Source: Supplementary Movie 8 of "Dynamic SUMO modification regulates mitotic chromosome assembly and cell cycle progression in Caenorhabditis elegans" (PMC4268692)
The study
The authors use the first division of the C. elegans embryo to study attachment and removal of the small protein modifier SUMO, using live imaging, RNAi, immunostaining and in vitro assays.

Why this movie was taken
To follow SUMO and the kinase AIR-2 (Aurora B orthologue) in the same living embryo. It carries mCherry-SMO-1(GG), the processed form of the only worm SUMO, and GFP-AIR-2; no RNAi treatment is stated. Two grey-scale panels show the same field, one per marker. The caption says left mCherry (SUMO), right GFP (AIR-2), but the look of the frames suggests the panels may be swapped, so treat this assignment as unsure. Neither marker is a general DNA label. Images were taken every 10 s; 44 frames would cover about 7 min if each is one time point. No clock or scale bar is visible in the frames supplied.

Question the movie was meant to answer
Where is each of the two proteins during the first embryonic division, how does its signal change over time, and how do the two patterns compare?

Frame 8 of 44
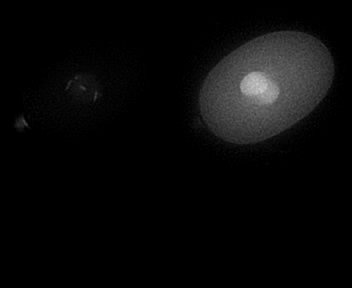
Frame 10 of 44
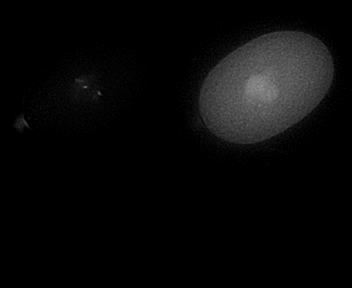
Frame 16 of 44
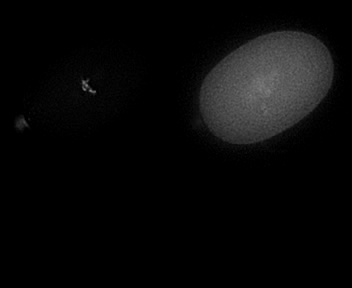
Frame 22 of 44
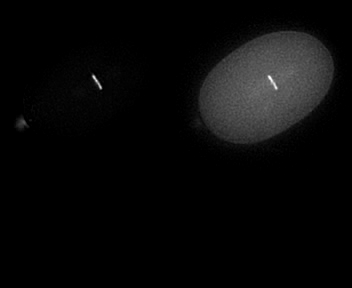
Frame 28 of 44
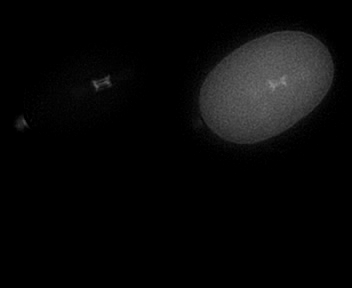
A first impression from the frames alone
SUMO joins chromosomes late and quickly, well after AIR-2, and peaks just before sister separation. Seen: AIR-2 marks separate rods from the start and a ragged cluster by frame 16. No matching SUMO structure is convincing until frame 18, when a bent trace follows the AIR-2 cluster. SUMO then rises to a sharp bar by frames 22-24. Earlier notes measured total SUMO there more than doubling while AIR-2 grew by about a quarter. Established: chromosomal SUMO needs the conjugation machinery, and the companion UBC-9-depleted embryo in the notes lacks the SUMO plate. Inference: conjugation is switched on by alignment or a late mitotic signal, not simply by envelope opening or AIR-2 arrival. Early saturation and haze could hide weak SUMO before frame 12, but by frames 14-16 the haze is low.

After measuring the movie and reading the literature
SUMO coats chromosomes late, peaking as they part
In the dividing worm egg the protein tag SUMO stays very faint on the chromosomes until about a minute before they separate, then climbs steeply and peaks as they part, although the kinase AIR-2 has been on them all along; the source paper already shows and plots this.

What switches SUMO onto chromosomes cannot be learned from these movies: none blocks chromosome alignment or delays anaphase alone, and my attempt to separate the possible triggers was undecided. What is seen is the timing, and the source paper already shows it.

In this embryo the kinase AIR-2 is on the chromosomes from the start. The nuclear SUMO pool is half lost at about frame 8, my marker for envelope breakdown. By frames 14-16 AIR-2 outlines a ragged cluster while SUMO there is only about 7-11% of its later contrast. It is not zero, and the matching shape is clear by frame 17, one frame before the reader's call. From frame 16 to 24 integrated SUMO rises 4.3-fold and AIR-2 1.27-fold. Contrast peaks at frame 24, total signal at frame 25 as the plate widens, so "at anaphase onset" is fairer than "just before".

This SUMO/AIR-2 comparison rests on one movie. A late rise against histone repeats in 3 of 3 other conjugation-competent movies and is missing in the one ubc-9(RNAi) movie, where chromosomes compact without gaining SUMO. Compaction adds to the visible contrast but is not the main cause. The paper's controls show that the signal is real conjugation needing UBC-9 and GEI-17, and that it falls about 80% without AIR-2.

The reader's inference that alignment or a late signal starts conjugation stays untested. One uniform criterion gives 25% of SUMO contrast 60-81 s before anaphase in 4 of 4 embryos. But in the two where envelope breakdown is visible, the delay from it is nearly as constant, 102-103 and 118-122 s. In the main movie SUMO climbs just as the plate thins, which fits alignment; thickness and SUMO also run together in Movie 7 and weakly in Movie 6. Movie 2 alone shows them uncoupled. I therefore withdraw my earlier lean towards an anaphase-linked signal. Slow loading after envelope breakdown and reduced removal also remain open.

Fig. 5b shows AIR-2 without SUMO at 1:30 after envelope breakdown, a trace at 1:50 and a full bar at 2:40; Fig. 5c plots SUMO rising about 1.7-fold with AIR-2 nearly flat in five embryos. Fig. 3b and the model in Fig. 7 say the same. My larger fold change probably reflects an earlier starting point and different masks (inference). Worm oocytes and human Aurora B show related orders or windows.

Verdict: real and repeatable within few embryos, and already reported. Nothing new is established about the cause.

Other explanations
1. Geometry: packing makes the plate brighter. About 5% as main cause. For: compaction overlaps the rise; AIR-2 contrast rises 2.2x f16-f24. Against: integrated AIR-2 grows 1.27x versus 4.3x for SUMO; H2B in Movie 2 stays near 15,000 over frames 77-84 while SUMO about triples; the ubc-9 movie compacts without SUMO.
2. Earlier SUMO hidden by haze or saturation. Likely for a minor pool, unlikely for the bulk. For: weak excess at frames 13-16 and in Movie 2 frames 70-77. Against: below about 11% of peak once haze is low.
3. Bleed-through of GFP. About 1-2% for the main rise. Against: the ratio changes 4.5-fold; AIR-2 midzone at frames 40-44 gives no positive SUMO contrast. It could feed the weak early excess.
4. Falling deconjugation. Open, about 20%. Against release from ULP-4 alone: Movie 7 (1 of 1) still rises, and Fig. 4b shows no significantly higher metaphase level.
5. Slow loading or clock from NEBD. Open. 25% SUMO contrast comes 102-103 s (main) and 118-122 s (Movie 2) after half-loss of the nuclear pool: a difference of 15-20 s, near the 10 s sampling. This does not argue against a fixed delay.
6. Alignment. Open. For: the main movie thins (minor-axis spread 2.06 to 1.23 at f17-18) just as SUMO climbs; pre-anaphase ratio versus thickness Spearman -0.81 main, -0.71 Movie 7, -0.42 Movie 6. Against: -0.05 in Movie 2, where thickness is roughly steady from frame 75 but the ratio stays 0.14-0.16 to frame 77.

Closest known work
Nearest: PMC4268692 (source, opened): same protein pair, stage, late rise, peak, and controls. Nothing in the observation is left as new; only the trigger is unaddressed, and I could not resolve it.
PMC9913629 (opened passages): human cells; Aurora B-SUMO2/3 proximity signals increase in prometaphase, accumulate towards metaphase and fall in anaphase. Same window; fixed cells, centromeric, one substrate, signal already in G2.
PMC5222697 (opened passages): worm oocytes; ICP-1 is at the midbivalent in the -2 oocyte and SUMO concentrates there only in the -1 oocyte. Same order, but meiosis and around NEBD.
PMC6138424 (opened passages): meiotic ring SUMO balance and proteases; not mitotic loading time.
PMC6679583, PMC5884673, PMC5856775, PMC8094117: search abstracts only, not opened; related timing, other systems.

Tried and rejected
My earlier draft claimed that the delay from NEBD differs between main and Movie 2 (80-100 versus 130-150 s) and that alignment precedes SUMO in Movies 2 and 7. With one uniform criterion the delays are 102-103 and 118-122 s, and Movie 7 thickness keeps falling as SUMO rises (Spearman -0.71). Both claims are withdrawn.
Movie 7 integrated 50% timing is mask-dependent (8-63 s before anaphase), because the mask grows at separation; contrast timing was used instead. Movie 6 starts when SUMO may already be rising, so its baseline is uncertain. M2 ratio-based 25% timing (44-58 s) is later than its contrast timing (60-63 s).
Bleaching or background drift: cytoplasm stays 71-72 over the rise. Misregistration: best shift 0-1 px for most frames. The displaced-mask measure detects the plate and is mostly null in ubc-9 movie frames 11-27; it gives z 2.5 and 2.8 at frames 10 and 28, outside the plate stage. Pre-NEBD values rejected as haze or saturation.
Movies 9-13 were not opened (five-movie limit). Searches 26, 37, 38 found no trigger experiment in this system.

